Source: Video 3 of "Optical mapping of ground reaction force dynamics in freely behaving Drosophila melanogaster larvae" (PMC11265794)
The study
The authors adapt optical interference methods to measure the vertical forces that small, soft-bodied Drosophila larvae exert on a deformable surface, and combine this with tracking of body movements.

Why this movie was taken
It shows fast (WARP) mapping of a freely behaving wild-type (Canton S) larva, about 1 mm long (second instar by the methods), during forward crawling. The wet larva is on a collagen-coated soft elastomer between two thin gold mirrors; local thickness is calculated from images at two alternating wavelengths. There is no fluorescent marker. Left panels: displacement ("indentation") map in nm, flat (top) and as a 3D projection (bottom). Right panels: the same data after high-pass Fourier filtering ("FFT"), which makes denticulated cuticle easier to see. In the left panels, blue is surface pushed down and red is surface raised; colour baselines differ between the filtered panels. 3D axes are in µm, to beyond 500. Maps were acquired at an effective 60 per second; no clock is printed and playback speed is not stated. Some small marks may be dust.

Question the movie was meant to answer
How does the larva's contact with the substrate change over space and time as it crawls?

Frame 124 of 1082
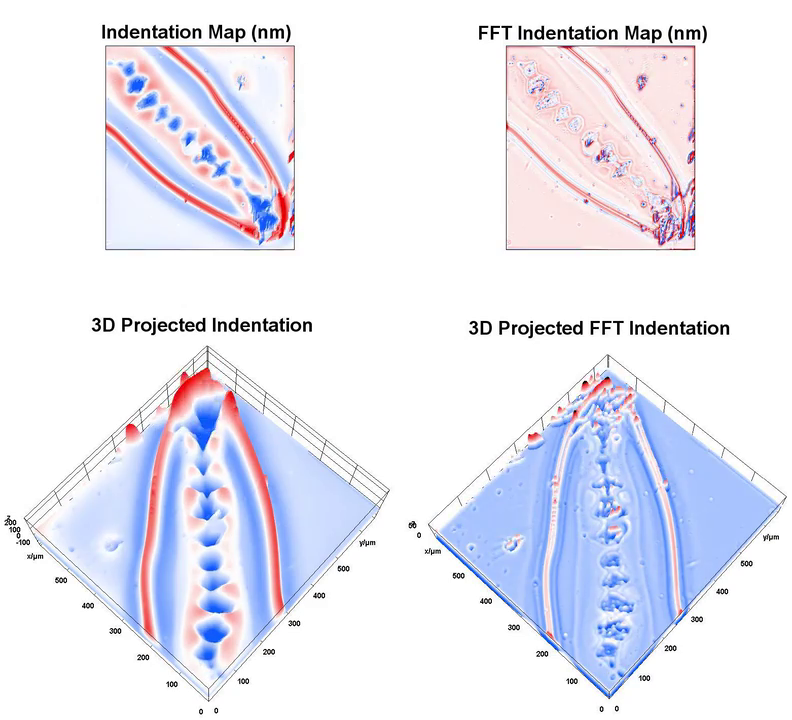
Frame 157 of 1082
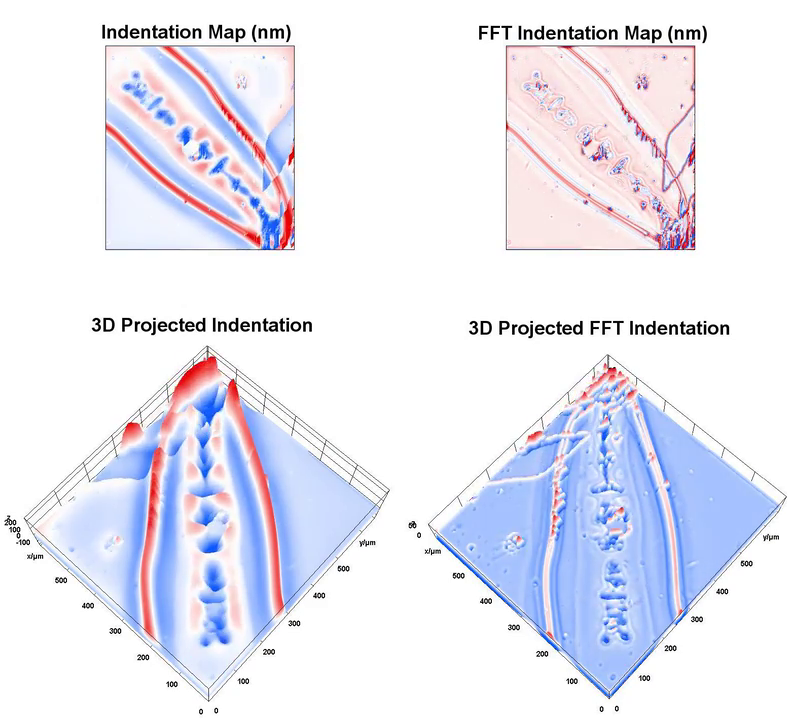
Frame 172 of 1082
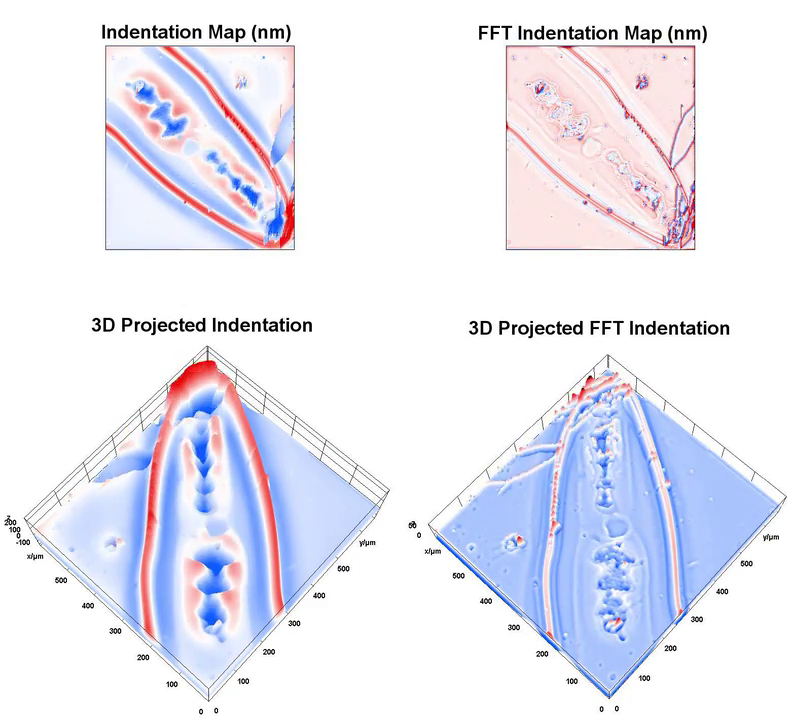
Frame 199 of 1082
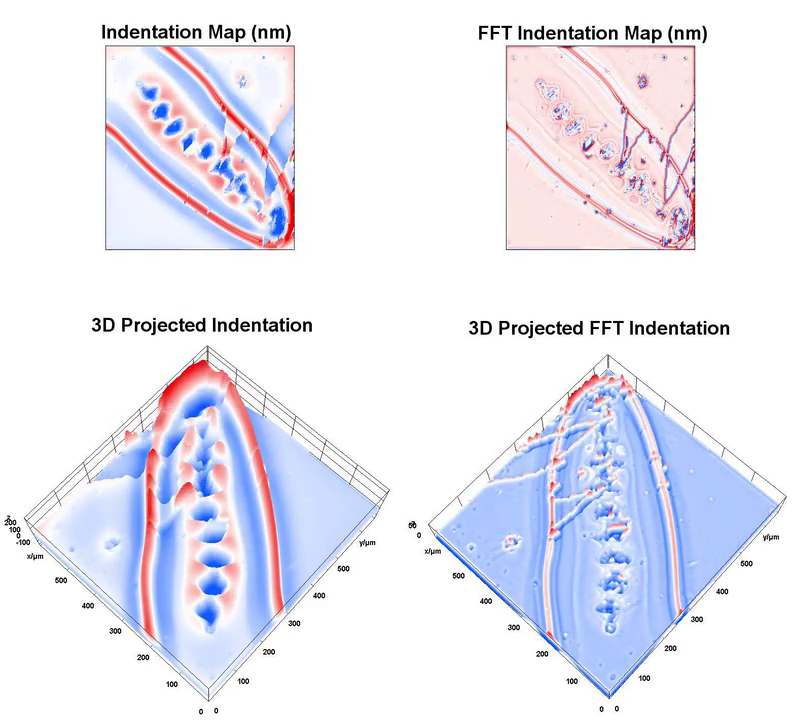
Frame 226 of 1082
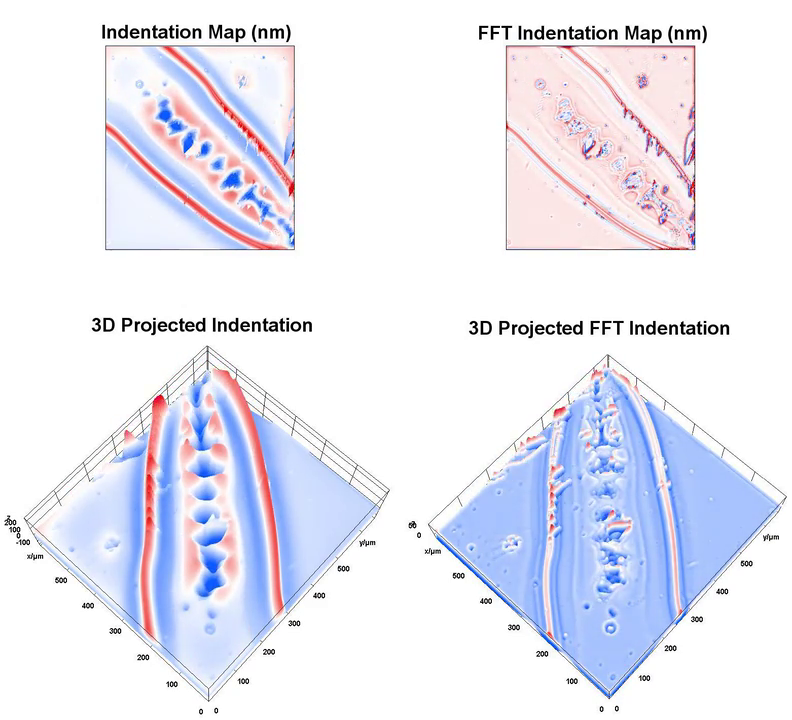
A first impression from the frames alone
A fixed substrate spot has a smooth dimple when uncovered and a jagged calculation break when loaded. Seen: whenever the lifted zone uncovers this spot (172, 250, 559-561, 862), a smooth, speckle-free dimple about 40 µm across lies there. Whenever a foothold covers it (124, 364, 523, 588, 694, 814, 895, 944, 1081), the sharp blank or jagged break sits at nearly the same place, whichever segment is pressing. The notes treated dimple and break as unrelated. Inference: both may come from one local defect, such as a softer or thinner patch, mirror delamination or a trapped water pocket. The unusually deep or broad press there may then be a substrate response, not a heavily loaded segment. If water is trapped, footholds may repeatedly press on a captured droplet. A true load maximum that exceeds the phase-unwrapping range explains the break less well, because the dimple persists without load.

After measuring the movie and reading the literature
A dust spot masquerades as a substrate dimple
One fixed dark speck blanks out a disc about 50 micrometres wide in the force map of one crawling larva, so the smooth "dimple" there and the jagged breaks seen when feet press on it are one measurement artefact, which the authors had already marked as dust.

Not testable here: the bare substrate before the larva, stiffness at the spot, and this movie's raw image stack. What the speck physically is therefore stays open.

The larva crawls by lifting one segment at a time while others press footholds into a soft mirror. The first reader saw a smooth dimple at one place when uncovered and jagged breaks when feet pressed there. Both are real and coincide. The disc returns in 2 of 2 independent uncoverings in one larva; the reader's four are two, because the second half of the movie replays the first at quarter speed. Its fitted centre differs by about 4 µm between the two events, and it is roughly 53 µm wide. False sharp edges are densest there: 0.27, against 0.04-0.12 at midline points away from it.

One local defect behind both is supported. Its mechanical version is not. Before frame 881 the disc centre stays near zero and never reads deep, while footholds along the midline are deep most of the time.

Two measurements cut against a perfectly blank disc. It reads about 29 colour units lower when the larva lifts. From frames 881 to 975, 30 of 48 sampled frames do read deep near the disc centre, though only 2% of late frames do 4 px away. The late values lie in straight vertical stripes, which look like calculation errors; I did not prove it.

The paper supplies the cause. Its pipeline supplement shows the same field with a black blob at the same fractional position, by eye, in both raw wavelengths. Those are about a quarter cycle out of phase, so an ordinary dark fringe should not be black in both. In the corrected map a pale patch bites into a foothold, and Figure 4a marks this patch 'dust artefact'. In another recording the authors mark a similar kind of fault as surface contamination (Figure 3).

Inference: with almost no light the two-wavelength ratio carries no height, and the continuity step must bridge the gap. On gentle ground the fill looks like a dimple; beside a steep foothold it breaks. Dust, debris, missing gold or a scattering bubble cannot be separated with these files; the deposited raw images could do it.

No disc as black and large appears in the one other interference movie, which shows only that the spot is local to this field. Depth, area or force at this spot should be masked; the passages I read do not say whether they were. This is an artefact the authors had already labelled.

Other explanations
1. Softer or thinner patch, true substrate response (0.02). For: fixed place; deep readings at (91,107) in 30 of 48 frames from 881 to 975. Against: no deep reading at (94,110) before 881 while feet pressed beside it; the late ones are straight stripes; softness does not make both raw wavelengths black.
2. Trapped water pocket or air bubble (0.05). For: round, smooth outline; the disc level moves with lift. Against: centre within about 4 µm in two uncoverings; a clear pocket should not be black at both wavelengths. A strongly scattering bubble is not excluded.
3. Mirror damage or missing gold (about 0.1, an optical blank too). For: gold on elastomer is described as prone to mechanical defects (PMC12643016). Against: a remaining mirror should still reflect (inference).
4. Overload beyond the unwrapping range alone (0.01). Against: the break follows the place in both strides and the disc remains without load. Steep loading probably contributes at the edge.
5. Compression or colour scaling (<0.01). Against: same mark in the printed raw, displacement and stress images.

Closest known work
PMC11265794 (opened; nearest): same field and same spot, already called a dust artefact. Left as new: only a measured statement that the smooth disc and the breaks share that spot. PMC8196160 (opened by keyword): the WARP method, with division images, fringe counting and lookup tables; discusses motion artefacts, no dust passage found. PMC12643016 (opened by keyword): newer microcavities; says gold surfaces are prone to mechanical defects, including when used for small animals; describes a different fitting artefact.

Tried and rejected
First impression of a disc sliding forward with each wave: a ring tracker locked on footholds and was discarded; threshold masks merged with footholds, giving left edges from 77 to 84 px, so my first statement of a 2 px limit was too tight and is withdrawn; circle fits validated on synthetic shifts show a fixed centre with about 1 px scatter. A strictly frozen level was tested and rejected. The filtered-panel texture value (11.1 in the disc against 1.9 beside it) went against 'speckle-free', but the 4 px sampling disc was not checked to exclude the outline, so it decides nothing; smoothness is by eye plus low spatial SD in the left panel. The first Video 4 search included the black border and was invalid.

